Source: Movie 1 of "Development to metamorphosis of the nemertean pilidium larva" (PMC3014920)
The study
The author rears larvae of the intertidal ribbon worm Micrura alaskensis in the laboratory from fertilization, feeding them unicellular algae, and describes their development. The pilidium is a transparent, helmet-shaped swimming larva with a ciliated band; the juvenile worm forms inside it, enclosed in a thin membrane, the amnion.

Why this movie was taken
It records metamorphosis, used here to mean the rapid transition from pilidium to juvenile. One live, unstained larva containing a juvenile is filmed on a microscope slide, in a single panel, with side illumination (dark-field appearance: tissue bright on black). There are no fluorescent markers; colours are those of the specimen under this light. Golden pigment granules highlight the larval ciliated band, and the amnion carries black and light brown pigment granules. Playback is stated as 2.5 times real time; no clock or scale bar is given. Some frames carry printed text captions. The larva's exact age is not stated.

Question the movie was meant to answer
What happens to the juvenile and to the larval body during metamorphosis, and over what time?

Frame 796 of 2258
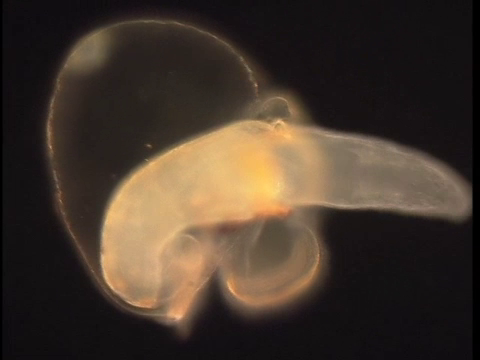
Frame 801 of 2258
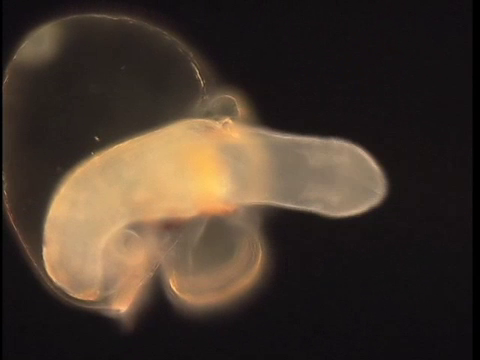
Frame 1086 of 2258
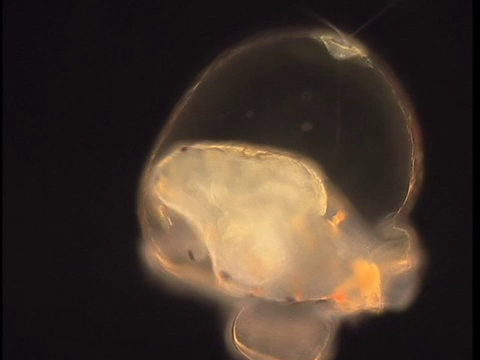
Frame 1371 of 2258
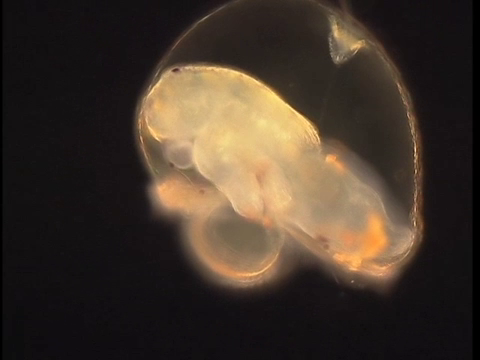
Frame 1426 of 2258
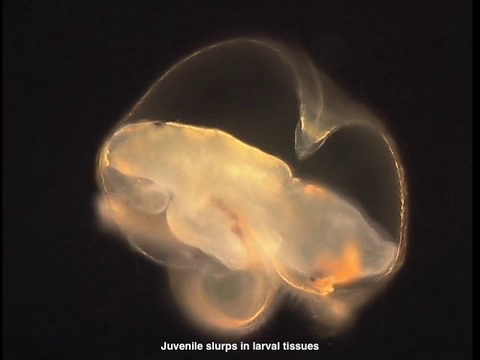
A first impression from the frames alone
The head escapes, goes back under the dome, and is finally unhooded rather than leaving through its hole. Seen: the head is outside and unobstructed by 709-967. No head projects by 1031-1086. At 1482-1681 it lies beneath a dome wall that looks continuous around its tip. It is clear only once the dome is pulled off toward the mouth, around 1805-1869. Inference: the captioned rupture is not the lasting exit. Its use may be to create a loose edge or bring the mouth against larval tissue, or it may be a failed escape. Overlap in depth could mimic re-enclosure, but the apical organ later rides across the head's surface, which supports it.

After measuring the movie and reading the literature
Worm pokes head out, then backs out tail-first
In the one larva filmed, the young ribbon worm pokes its head through the larval wall, pulls it back inside, and then leaves tail-first from the other end while swallowing the larval body, which comes off its head last; the paper's own movie legend already describes it as backing out.

This rests on one larva of one filmed, seen from one side under a coverglass. A second viewing angle, a mark beside the hole and free larvae could not be had, so the order of events is seen and its cause is untested.

The observation holds. The pale head breaks through the larval wall at about frame 709 and stretches freely into the water until about 1009. It then shortens smoothly: its reach beyond the orange amnion collar falls from 124 to 51 px at near-constant focus. By eye a short tip comes out twice more, about 1065-1113 and 1197-1277, but none of three automated measures separates these episodes from the withdrawals between them, so I do not lean on them. From about 1289 the head stays in. At 1377-1473 it reaches the wall from the inner side, and later the apical plate is pressed against it beneath the same wall, with a cavity between them when the tip pulls back. The distance from head edge to black background is 7 px while the head is out, 24 px at 1377-1473, 31 px at 1657-1720, and 7 px once the worm is clear. Mere overlap in depth is therefore unlikely, though not excluded.

What the first reader missed is the true exit. At 1501-1545 the tail comes out at the opposite end while the head is still covered. By comparison with Figure 4C this is the posterior side. The worm reverses out, and the dome is drawn off its head last. So the inference that the captioned rupture is not the lasting exit is right. A failed escape is not supported, and a use in feeding cannot be judged.

The source already gives the outline. The movie legend calls this a typical sequence in which the juvenile breaks both membranes, 'then backs out of the larval body while simultaneously consuming the larval tissues'. Figure 5 shows only the head-out stage and the final worm. PMC5299685 cites this study for the same species often emerging caudal end first at the base of the posterior lobe, and describes backing out in pilidium nielseni. What I did not find in print is only that the head, once fully out, goes back under the dome before the tail leaves. That is a small detail, in one compressed larva; the main finding is ordinary and already described.

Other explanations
1. Overlap in depth imitating re-enclosure (about 5%). For: a single focal view. Against: the head shortens to less than half its reach at near-constant focus, and the tip bears on the wall and apical plate from beneath.
2. Failed escape or confinement by the coverglass as the main cause (about 10%). For: larvae were trapped under a coverglass. Against: the author calls the sequence typical and saw metamorphosis in culture containers, though she does not say head re-entry occurred there. Untested here.
3. The first hole loosens an edge or brings the mouth onto larval tissue (cannot tell, about 35% as a contribution). For: orange amnion and ciliated tissue lie by the mouth region at 1405-1473. Against: captioned swallowing occurs while the head is hooded; neither mouth nor hole margin is resolved.
4. The short second and third protrusions are focus or tilt effects (about 15%). For: no automated measure separates them. Against: tip shrinks stepwise at 1081-1133 and 1273-1285.
5. The dome grows over a stationary head (about 2%). Against: the head moves, the wall does not grow.

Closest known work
Nearest: PMC5299685 (opened, passages). Same species 'often emerges caudal end first' at the base of the posterior lobe, near two amniotic pores, citing the source paper; pilidium nielseni backs out near its pore drawing the larval body into the mouth; pilidium recurvatum emerges near a pore. Left as new: only that the head first projects fully and then goes back under the dome (1 of 1 larva).
PMC3014920 (source, opened, passages): legend states backing out while feeding; no account of head withdrawal found.
PMC4426647 (opened, passages): same species ruptures the enclosure and engulfs the larva 'in a minute or less'; no exit route.
PMC3670813 (opened, passages): Lineus albocinctus emerges and swallows remaining tissue; cites Cantell 1966 on devouring, which I could not read.
PMC4017827 (opened, passages): growth zones; nothing on exit found.

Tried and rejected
Three automated measures for the short second and third protrusions, all failing to separate out from in: black-shell fraction, edge-to-black distance, tip-to-collar distance. A grey-pixel count in a check was also not decisive: 474 px at 1029-1061 against 1441-1880 px at 1065-1373, with no drop at 1117-1193. Splice and duplicate check: no duplicates, no splice that explains the withdrawal. Searches for head re-entry in the literature: none found. Other movies not opened because they show earlier, stained stages.

